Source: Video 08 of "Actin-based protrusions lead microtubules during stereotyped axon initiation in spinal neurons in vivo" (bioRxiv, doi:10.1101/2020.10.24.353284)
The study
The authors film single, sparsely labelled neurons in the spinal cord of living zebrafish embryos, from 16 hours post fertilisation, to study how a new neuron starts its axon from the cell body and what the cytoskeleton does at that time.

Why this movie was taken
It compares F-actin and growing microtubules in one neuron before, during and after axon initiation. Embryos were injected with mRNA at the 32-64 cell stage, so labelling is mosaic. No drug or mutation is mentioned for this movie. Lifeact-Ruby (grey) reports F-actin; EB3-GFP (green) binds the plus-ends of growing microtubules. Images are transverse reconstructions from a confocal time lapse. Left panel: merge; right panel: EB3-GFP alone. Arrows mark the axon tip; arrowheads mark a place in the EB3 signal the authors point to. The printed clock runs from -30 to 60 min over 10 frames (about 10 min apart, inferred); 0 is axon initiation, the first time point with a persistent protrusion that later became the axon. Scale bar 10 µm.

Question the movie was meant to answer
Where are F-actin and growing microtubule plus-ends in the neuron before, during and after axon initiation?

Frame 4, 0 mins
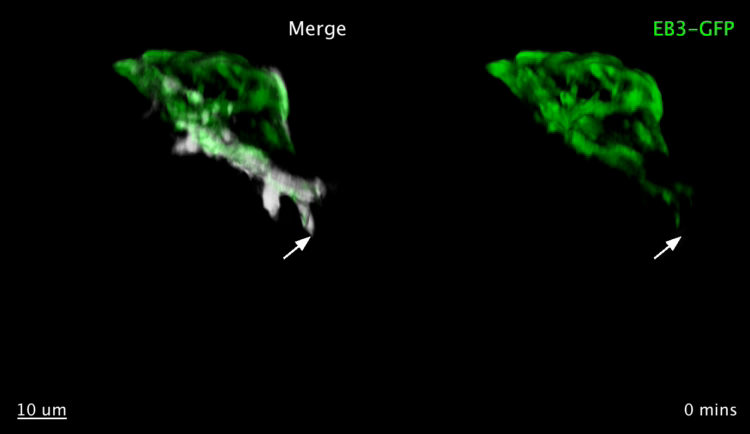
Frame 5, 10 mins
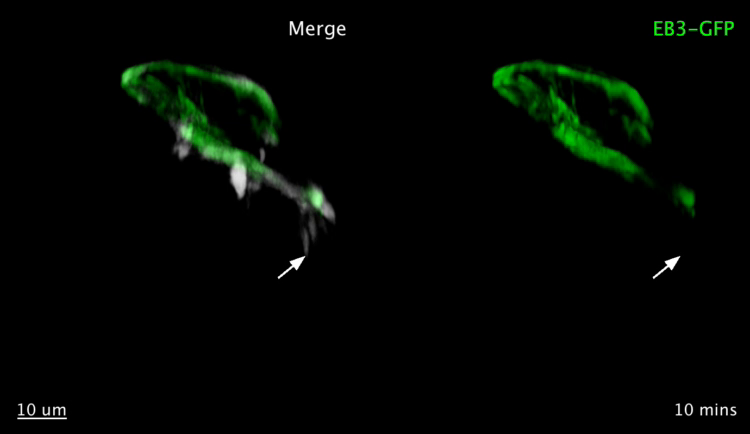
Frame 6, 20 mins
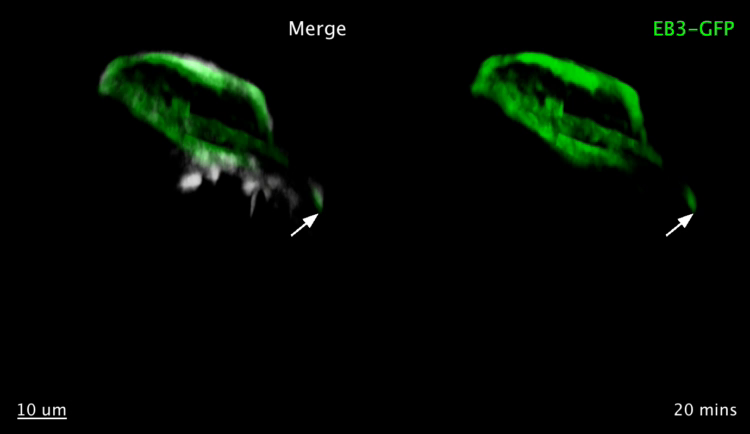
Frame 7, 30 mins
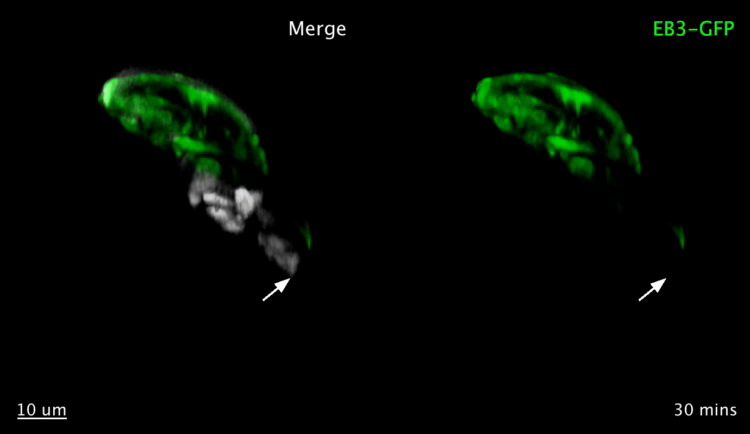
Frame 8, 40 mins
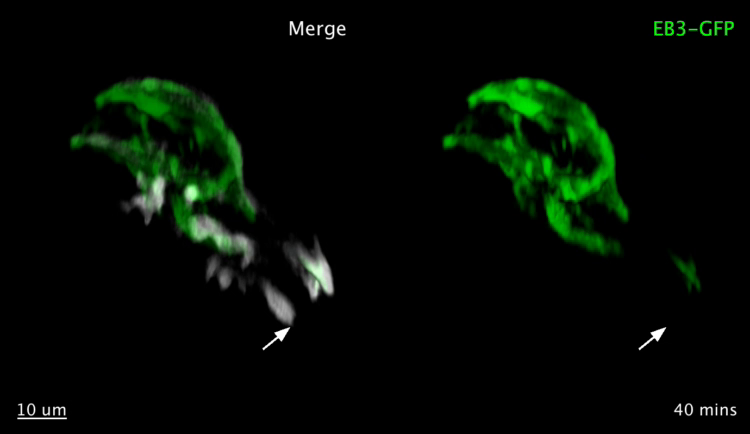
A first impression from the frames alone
EB3 repeatedly occupies the outer flank of the axon end, while soma-facing actin branches stay EB3-poor. The frames show a recurring sidedness. The thick neighbour branch at 0 min, the arrowed filopodia at 10 min, the lobe at 30-40 min and the side process at 60 min all lie on the soma-facing side and have little or no EB3. The distal EB3 patch or core lies along the outer flank at 10, 30, 40, 50 and 60 min. The thin streak in the arrowed branch at 0 min is a partial exception. The elongating axon of 50-60 min follows the outer flank. Inference: an outer substrate, perhaps the basal lamina or pial surface, may capture microtubules or supply a local stabilising signal, so microtubule position within the growth cone could be set by contact before a branch wins. A curved shaft that simply places its core on the outer side would look similar.

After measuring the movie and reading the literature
Growing microtubules visit different branches of young axon
In still frames of one neuron, growing microtubules seem to keep to the outer side of a new axon's end, but a faster film of the same cell shows signal fading there and appearing in the seemingly empty branch within about two and a half minutes.

A new spinal axon pauses as a small, forked, actin-rich protrusion before it grows. The first reader noticed that in Video 08 growing microtubule ends (EB3) seem to sit on the outer, basal side of this protrusion while soma-facing actin branches look empty, and proposed capture by the basal lamina. That cause cannot be tested here, because no basal marker was imaged with EB3.

The emptiness is real in the displayed frames of this one neuron. Four of four separate soma-facing actin pieces, at 10, 20, 30 and 40 min, have a displayed EB3 of zero, and the 60-min side process is also empty. The outer position is not consistent. EB3 is clearly outside the actin centroid in 2 of 7 frames, 20 and 30 min (15 and 34 px). At 0 min it runs into the arrowed branch; at 10, 40 and 60 min the offset is about one pixel outward, and at 50 min it is inward. Actin rims lie outside EB3 at 50 and 60 min. Registration is uncertain by several pixels, so small offsets count for neither side.

The best test is Video 09, EB3 every 5 s in what Figure 4D shows as the same cell. At 30 min, where Video 08 has its most striking outer patch and empty lobe, the bright tip spot fades to background in about 150 s (16.1, 5.3, 1.25 by thirds), while the branch at the tip arrow gains EB3 (2.8, 6.1, 6.0). Out-of-cell haze is steady. The authors' track map also fills the distal branches. The two sites reach equally far basally and differ mainly rostro-caudally, an axis hidden in the transverse view. So at the one time point that can be tested, an empty branch was empty only for a moment. Matching the two views rests on shape and arrows.

Several results weaken a stronger reading. A third branch also loses EB3 (8.1, 7.1, 2.5), the arrowed branch fluctuates, and it never becomes as bright as the early spot. The spot's reach shrinks, so the protrusion may have retracted; no actin channel accompanies this film. Regions were chosen after viewing, and no chance test was run. A weak outer bias remains possible: of three further cells, one (Cell 03) fits it at 30 min and one (Cell 02) does not.

What remains is familiar: a microtubule core with actin-rich edges, and pioneer microtubules probing actin branches, as reviewed in PMC4485311. Alternation of a related marker between neurites is in PMC3087191. New here is at most one instance, in one cell, already drawn in Figure 4D but not discussed. Comet counts per branch in films with a membrane outline and a basal marker would settle both questions.

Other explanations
1. Basal-lamina contact captures or stabilises microtubules on the outer flank (about 10%). Not testable here: no basal marker was imaged with EB3. For: right is basal in this view; wild-type axon tips lie 0.64 µm from the basal surface (n = 5 cells; Fig 6E); laminin contact directs Kif5c560 in retinal neurons. Against: the outer spot is lost within about 2 min, the arrowed branch fills, and offsets at 0, 50 and 60 min are not outer. Whether contact was kept is unknown. 
2. Branches too thin, or clipping hides weak EB3 (contributory, about 50%; not exclusive). For: exact zeros in Video 08 but weak non-zero EB3 in Video 09. Not tested with a membrane marker. 
3. Curved shaft puts the core on the outer side (about 10% as main cause). For: Video 09 at 60 min has EB3 at 0.14-0.26 from the outer edge distally, though the outline there includes a side process. Against: 0.54-0.64 in the proximal shaft. 
4. Misregistration or sequential acquisition: can explain a few px, not 15-34 px. 
5. Retraction of the outer protrusion during Video 09 rather than EB3 leaving it: open; it would still leave the filled arrowed branch unexplained by a fixed exclusion.

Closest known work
Nearest opened: PMC4485311, review: bundled microtubules in the growth-cone centre, single pioneer microtubules exploring actin-rich filopodia, their direction often predicting outgrowth. Same layout and probing; differs in being mostly cultured growth cones. 
PMC3087191 (opened): laminin contact directs Kif5c560 in zebrafish retinal neurons; in culture the signal oscillates between laminin-contacting neurites. Same ideas of contact and alternation; differs in marker, cell type and scale (neurites, not branches of one tip). 
PMC9638849 (opened in part): published version of this study with the same EB3/lifeact data; passages read do not mention sidedness or alternation; its appendix was not seen. 
PMC5397401 (not opened; abstract): plus-end dynamics in zebrafish sensory axon arbors. 
Left as new: only a single in vivo instance of EB3 visiting sibling branches of a paused nascent axon, already drawn as tracks in Fig 4D.

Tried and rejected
Outer-flank bias across all frames (clear in 2 of 7). Soma cortex as a registration standard (weak; edge estimates failed in several frames). First region in Video 09 missed the outer spot (y 150-170); corrected in a check, so regions are post hoc. 'Exchange between branches' was dropped: the caudal branch also falls and no chance test was run. Not run: comet counts per branch, soma-intensity control, the -30 and 0 min parts of Video 09 by branch. µm distances avoided: by Video 08's bar (50 px) the cell appears far longer than by Fig 4D's bar. Videos 07 and 10 cannot test EB3.

